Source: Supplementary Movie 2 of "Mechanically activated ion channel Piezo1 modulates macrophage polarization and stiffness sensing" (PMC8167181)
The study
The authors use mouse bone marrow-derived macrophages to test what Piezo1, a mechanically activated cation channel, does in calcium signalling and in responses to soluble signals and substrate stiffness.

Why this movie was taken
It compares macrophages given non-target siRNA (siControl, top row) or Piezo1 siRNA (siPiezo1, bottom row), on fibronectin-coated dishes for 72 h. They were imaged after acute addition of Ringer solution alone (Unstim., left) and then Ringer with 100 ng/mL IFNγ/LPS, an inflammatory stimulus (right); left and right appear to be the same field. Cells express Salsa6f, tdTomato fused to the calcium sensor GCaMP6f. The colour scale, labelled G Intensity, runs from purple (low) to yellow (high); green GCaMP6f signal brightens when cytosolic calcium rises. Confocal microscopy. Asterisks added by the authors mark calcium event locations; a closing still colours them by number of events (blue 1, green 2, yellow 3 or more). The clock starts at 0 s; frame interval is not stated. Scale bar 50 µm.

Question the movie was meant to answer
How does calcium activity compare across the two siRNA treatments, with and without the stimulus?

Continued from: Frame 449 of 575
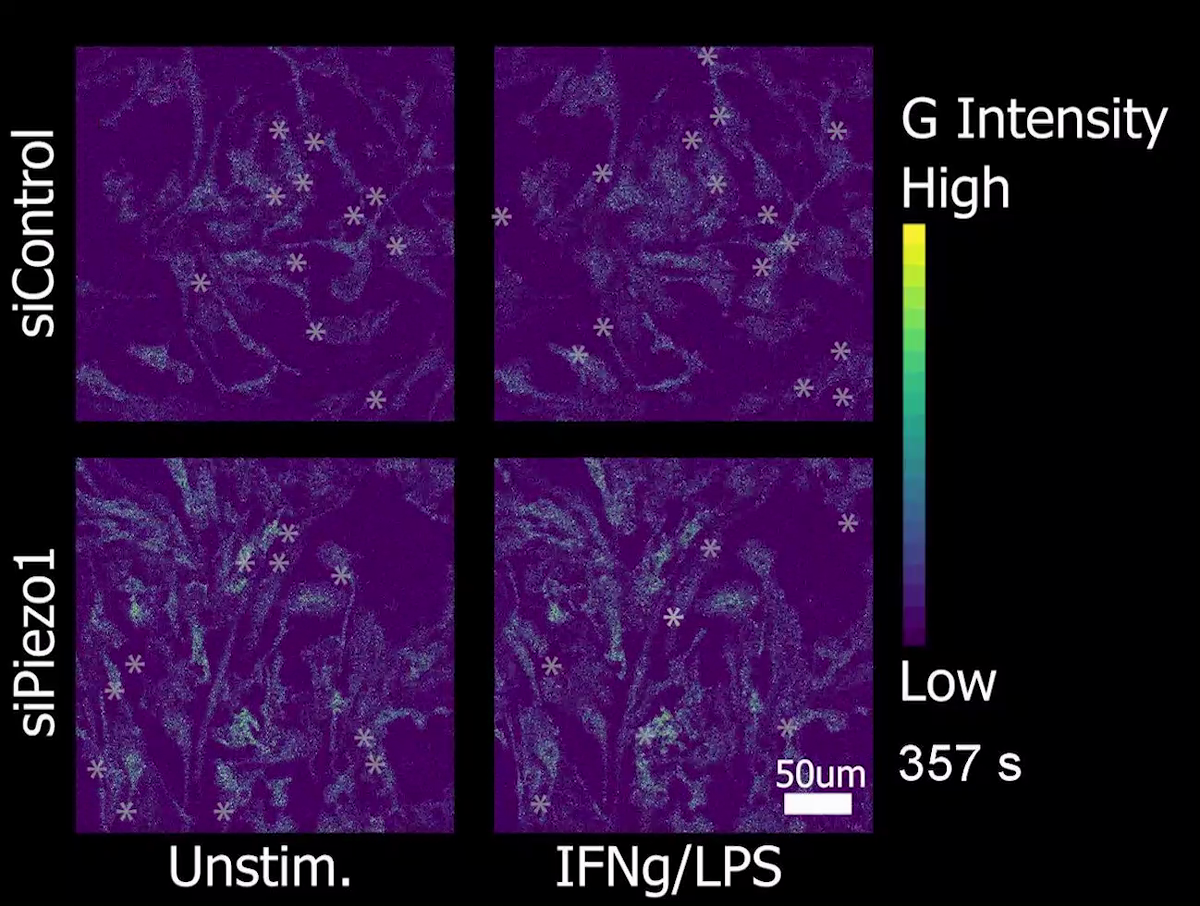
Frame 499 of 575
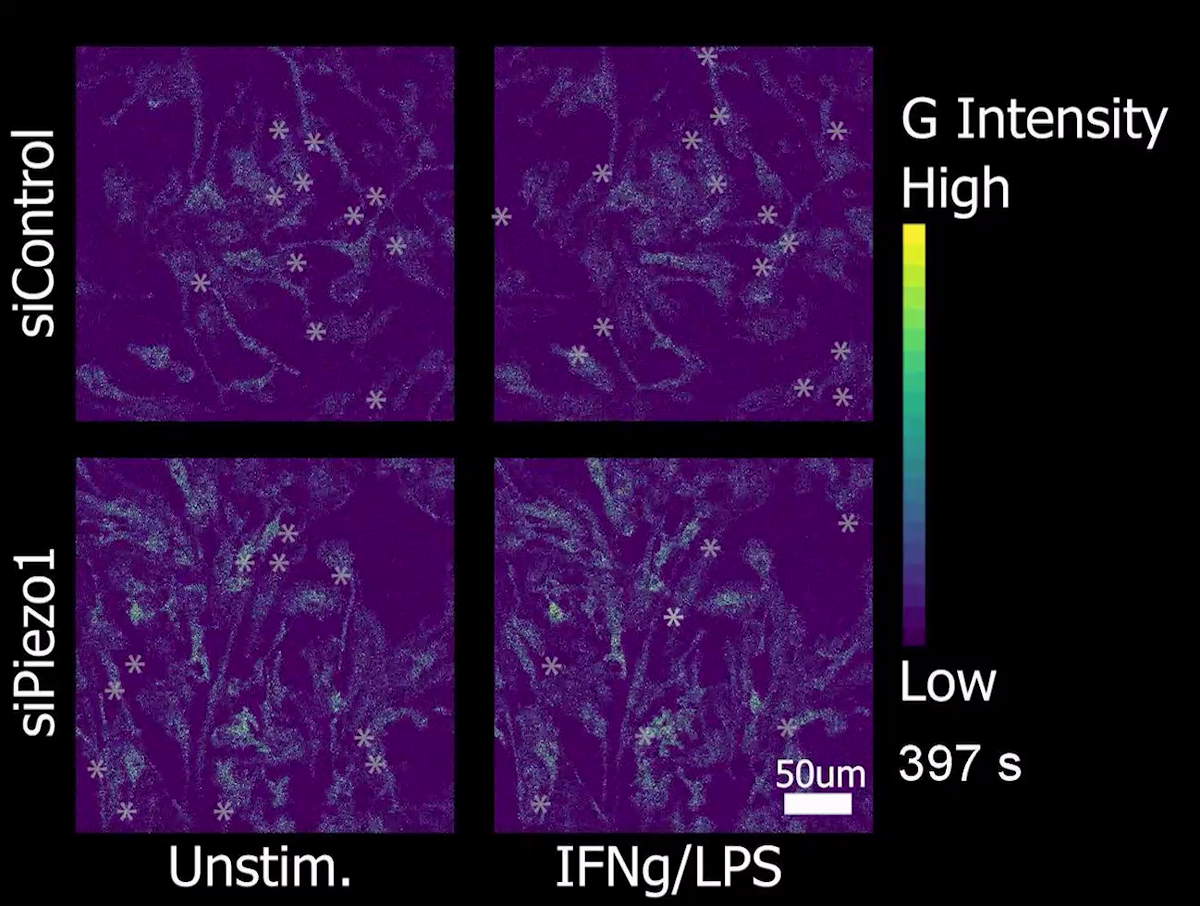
The macrophages fire brief, local transients in all four conditions in the last 40 s. In Ringer, a thin siControl process brightens at 360 to 364 s between the two scored sites that flank the very first event. With IFNγ/LPS, a siPiezo1 cell brightens at a scored site for about 2 s at 363 s. The siControl process that fired at 307 s fires again at 378 s, with a rise and fall in about 3 s, and another stimulated siControl site brightens near 390 s. In Ringer, the siPiezo1 cell with a small rise at 326 s fires again, more strongly, at 381 s.

Several cells thus fire again near where they fired before, across treatments, so firing seems to depend on lasting local conditions, such as adhesion tension or filled stores, as much as on chance. A few siPiezo1 cells also brighten slowly over tens of seconds in both conditions. That is more likely a change of shape or focus than a transient; without tdTomato, a modest sustained calcium rise cannot be excluded.

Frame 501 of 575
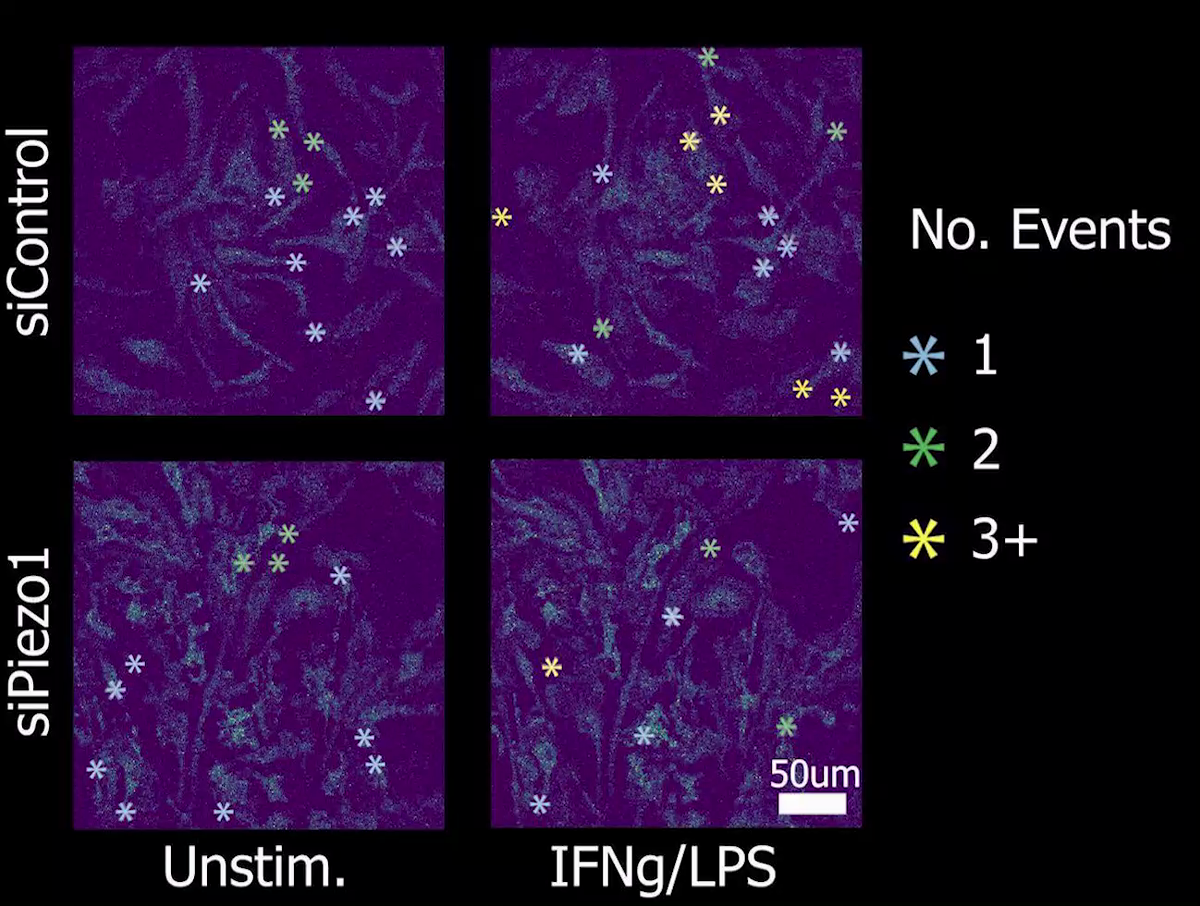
Stimulated siControl macrophages emerge as the most active group in the authors' closing tally. In Ringer alone, siControl and siPiezo1 cells match, each with 11 sites and 14 events. With IFNγ/LPS, siControl cells have 15 sites, six firing three or more times, so at least 30 events; siPiezo1 cells have seven sites and at least 11. The stronger transients seen during the recording point the same way: in siControl cells they are several times more frequent with the stimulus than without, and in siPiezo1 cells they become rarer.

Basal events therefore seem not to need full Piezo1 levels, whereas the extra activity after stimulation does. In other macrophage work LPS brings TLR4 and Piezo1 into a complex, and Piezo1 loss strongly suppresses the LPS-induced calcium influx (PMC8192512), so TLR4 signalling may act on Piezo1 closely. It might do so by raising membrane tension through actomyosin or by sensitising the channel; knockdown could also alter store release indirectly. These are single fields, not normalised to cell number.

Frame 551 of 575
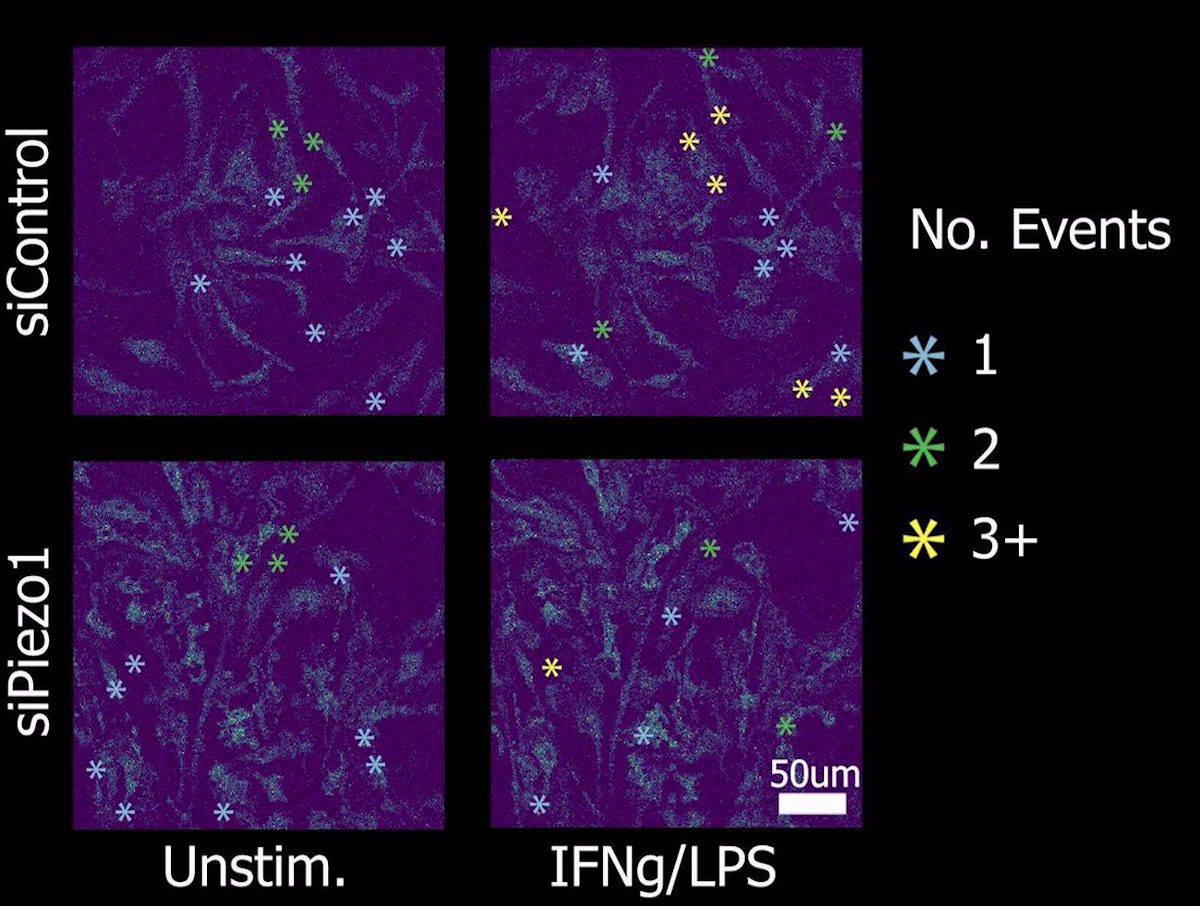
The macrophages give no new calcium activity here, because this is a held still. The unchanged GCaMP6f pattern is therefore not another quiet period, and the authors' tally stays as I counted it.

The tally does show how the response to IFNγ/LPS is built. In siControl, scored sites rise only from 11 to 15, but sites firing more than once rise from three to nine. Much of the extra activity thus comes from repeated firing, which suggests the stimulus makes the trigger recur more readily rather than simply recruiting more cells. In siPiezo1, repeat sites stay at three and total sites fall from 11 to seven, so that gain is missing.

A Piezo1 channel that reopens more often under actomyosin tension would explain this, as would calcium entry through it priming IP3 receptors. Showing which would need a Piezo1 blocker, calcium-free medium and store depletion, with counts per cell across several fields.

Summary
Macrophages hold cytosolic calcium low with pumps and buffers, so brief channel opening or ER release produces a transient rise in GCaMP6f signal. Piezo1, opened by membrane tension, is one possible source. Most cells rested most of the time in all four conditions, and neither Ringer nor IFNγ/LPS set off a shared wave. Instead, single cells fired throughout, usually in a patch or thin process, and mostly recovered within 2 to 10 s while neighbours stayed level, so the trigger acts within one cell. Several places fired repeatedly: one stimulated siControl cell fired at 5, 17, 78 and 168 s, the last the brightest rise of the recording, and weakly near 303 and 313 s. Another siControl cell fired strongly in Ringer at 263 and 301 s. The siPiezo1 cells fired too, in Ringer (for example 71 to 80, 91, 175, 230 and 381 s) and less often with stimulus (263, 320 and 363 s). Whether calcium entered through Piezo1 itself or came from stores is not shown.

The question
Largely answered for these fields. In the authors' tally (frames 501 and 551) the treatments match in Ringer, with 11 sites and 14 events each. With IFNγ/LPS, siControl cells reach 15 sites and at least 30 events, siPiezo1 cells seven sites and at least 11. Counting only the stronger transients by one fixed criterion gives the same direction: siControl rises from 5 to 18, siPiezo1 falls from 9 to 4. The extra activity after stimulation therefore appears to require normal Piezo1 levels, whereas basal activity does not. This fits other work in which Piezo1-deficient macrophages lose most LPS-induced calcium influx (PMC8192512). The companion recording, in which the Piezo1 agonist Yoda1 raises calcium in most siControl but few siPiezo1 cells, supports effective knockdown. One field per siRNA treatment, not normalised to cell number, shows neither reproducibility nor mechanism.

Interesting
1. Active places persist from Ringer to stimulus. The two fields of each row match without shift, and the most active stimulated siControl spot lies where a Ringer event occurred at 215 s; the stimulated siPiezo1 site rising at 70 and 200 s lies beside one that fired in Ringer at 271 s. Some cells may be primed by high tension or filled stores. Moderately sure; track single cells with traction imaging.

2. The tallest rises (78, 127, 168, 263 and 301 s) are all in siControl cells; siPiezo1 rises are mostly lower, although the one at 71 to 80 s covers the longest stretch, about 40 µm. Piezo1 entry might boost a release that can start without it. Low confidence, since sensor level is unknown; compare event size in GCaMP6f/tdTomato ratio, in calcium-free medium and after store depletion.

3. Distant spots sometimes fire in sequence: sites 35 to 40 µm apart follow one another by 1 to 7 s in stimulated siControl at 5, 78 and 168 s, and two ends of what looks like one cell by about 2 s in Ringer at 301 s. A messenger or a pull may travel along the cell, but coincidence is possible. Low confidence; image with a membrane marker and faster frames.

